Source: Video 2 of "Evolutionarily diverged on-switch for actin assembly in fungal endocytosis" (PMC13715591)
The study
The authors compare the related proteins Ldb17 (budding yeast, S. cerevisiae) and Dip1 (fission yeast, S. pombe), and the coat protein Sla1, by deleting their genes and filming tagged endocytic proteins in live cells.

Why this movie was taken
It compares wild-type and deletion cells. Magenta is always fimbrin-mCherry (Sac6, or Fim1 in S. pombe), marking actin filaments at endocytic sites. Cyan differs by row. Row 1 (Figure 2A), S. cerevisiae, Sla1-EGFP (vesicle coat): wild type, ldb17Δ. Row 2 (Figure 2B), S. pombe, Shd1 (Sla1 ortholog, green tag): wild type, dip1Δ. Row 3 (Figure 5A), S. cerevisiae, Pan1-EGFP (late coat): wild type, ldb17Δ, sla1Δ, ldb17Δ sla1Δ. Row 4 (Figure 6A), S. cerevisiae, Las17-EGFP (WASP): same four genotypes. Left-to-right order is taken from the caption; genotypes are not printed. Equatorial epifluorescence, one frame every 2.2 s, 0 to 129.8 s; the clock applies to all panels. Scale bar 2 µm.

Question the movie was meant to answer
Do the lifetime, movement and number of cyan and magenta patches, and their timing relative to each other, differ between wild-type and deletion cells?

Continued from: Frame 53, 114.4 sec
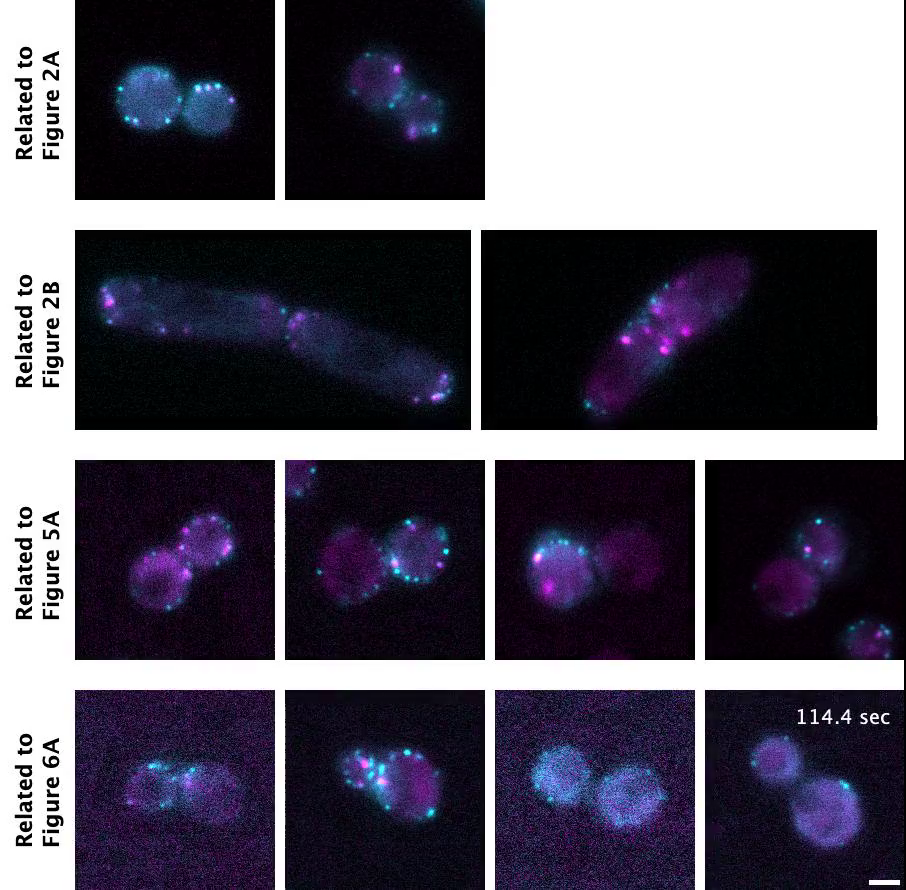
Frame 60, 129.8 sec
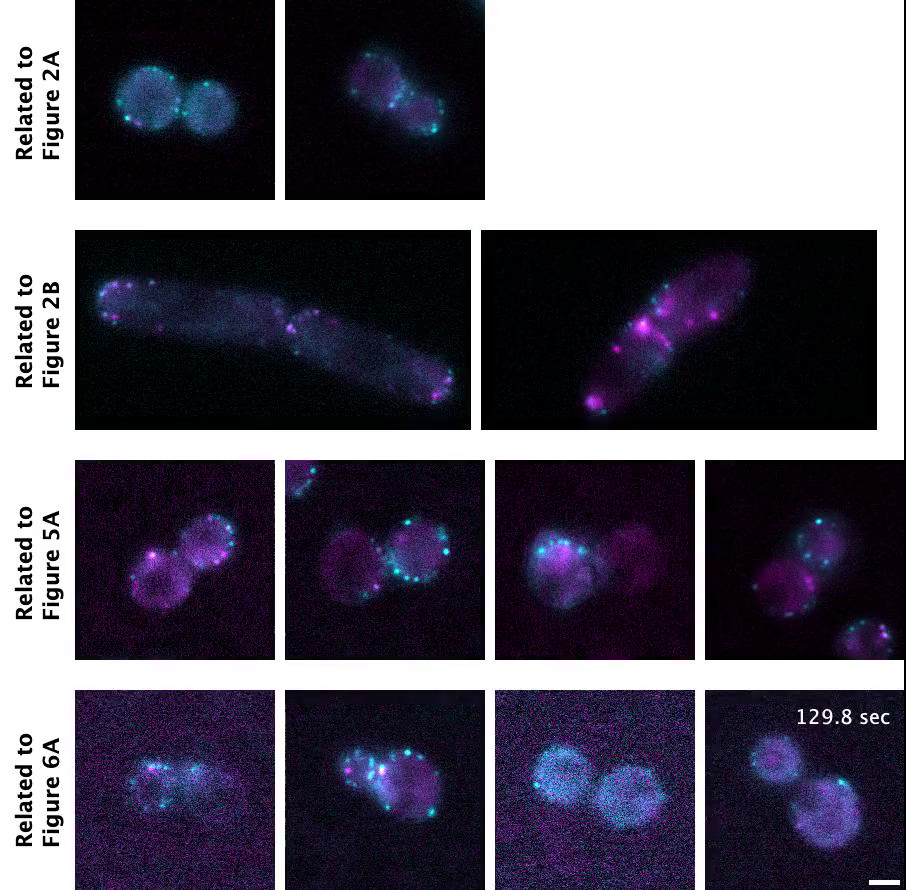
The waiting tip site in dip1Δ finally starts actin. Fimbrin is barely detectable at 118.8 s, clear by 121–123 s and a large mass by 129.8 s, with residual Shd1 beside it. The mid-cell burst does not spread evenly: one side swells while other patches shrink. Fimbrin also lines up in a streak across the cell, parallel to and just beside a dark band at the cell's exact middle that has been visible throughout. That band is probably the division plane, so these sites probably lie along the membrane there, though the line could include ring actin. Wild-type budding yeast instead clears its row of bud Sla1 patches within this interval.

In ldb17Δ, the Pan1 site near the neck loses fimbrin and most of its Pan1, finishing its sequence, while many neighbours still wait. One Las17 site at the neck fires intensely, but patches on the mother stay put. In sla1Δ, the deep fimbrin mass disperses and most Pan1 on the strip persists. Las17 in the double-mutant mother stays stalled to the end.

Overall, these cells support rare actin initiation, with oversized bursts clearest where Sla1 is missing. Many waits outlast the movie, so their lifetimes are minimum values.

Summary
Each cortical patch is an endocytic site. The coat and Las17 gather first, then Arp2/3 builds a branched, fimbrin-crosslinked actin network that drives the membrane inward, after which coat and actin disassemble. In wild-type cells actin follows the coat promptly. Shd1 patches that form during the movie gain fimbrin after a median of about 9 s (for example, Shd1 from about 24 s and fimbrin from 31–35 s at the division site). Budding yeast Sla1 and Pan1 patches take about 11–13 s.

Without Ldb17, Sla1, Pan1 and Las17 sites wait, then start one by one. A mother Las17 site fires near 33 s, neck Las17 present from 0 s fires near 88 s, and a mother Sla1 site present from 0 s fires near 101 s. In dip1Δ, tip Shd1 sites start only near 59 s and 120 s. In fission yeast lacking Dip1, other work likewise found the WASP protein stalled at the cortex, sometimes for hundreds of seconds, before actin assembled [PMC9168731]. Single actin bursts are large in dip1Δ, sla1Δ and the Pan1 double mutant. In the Las17 double mutant, bursts are few and one bright Las17 patch on the mother stays put for all 129.8 s. Most bursts still turn over, so the rare step is probably making the first filaments.

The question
Partly answered. Coat and Las17 patches last longer in the deletions, and fimbrin arrives later (0, 61.6 and 129.8 s compare well). About 21 of 58 tracked Pan1 patches in ldb17Δ last over 60 s against 6 of 100 in wild type, and 18 of 97 Shd1 patches in dip1Δ against 8 of 146. The few new sites that fire wait a median of about 29 s (Sla1) or 53 s (Pan1) in ldb17Δ, and about 24 s (Pan1) in sla1Δ. Waiting patches stay still, and some sites shift slightly inward once actin is present (17.6 s in wild-type fission yeast; 44 s in ldb17Δ). Fimbrin patches are fewer in dip1Δ (about 11 per frame against 27) and in the Sla1-tagged ldb17Δ cell (about 3 against 9), which has almost none at 68–77 s. Patch counts in the Pan1 and Las17 rows are not reliable. The double mutant looks most impaired. However, there is one main cell per genotype and marker, many lifetimes are cut off by the movie's ends, and rising noise hampers late counts, especially in the Las17 cells. Direct actin seeding is not shown.

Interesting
1. In sla1Δ, actin sweeps along a Pan1 strip and clears it in order before the adjacent coat fires (62–96.8 s). Filaments from one burst may seed the next when dedicated seeding is weak; in fission yeast, fragments severed from older patches have been proposed as seeds [PMC9168731]. The Pan1 double mutant is weaker evidence, because two of its clusters gain fimbrin together at about 42 s. Low to moderate confidence. Test whether firing rate falls with distance from a burst, against shuffled timings, or whether blocking severing alters it.

2. Stalled Las17 can stay for up to 129.8 s without firing (ldb17Δ and double-mutant mothers), even with a fimbrin streak just beneath it at 15–22 s in the double mutant. Departure may usually require actin at the site itself, although one of that mother's two bright Las17 patches faded in place by 79 s. The persistence is fairly certain, the mechanism is not. Photobleach Las17 to see whether its molecules exchange, and compare with latrunculin-treated wild type.

3. Some sites keep their coat or Las17 for about 20 s after fimbrin arrives: a dip1Δ tip site (59–77 s) and an ldb17Δ neck Las17 site (88–108 s). Actin presence may not equal productive force. Low confidence, since the dip1Δ site's Shd1 dips and recovers, as several overlapping sites would. Use super-resolution imaging or correlative electron microscopy to measure membrane depth.

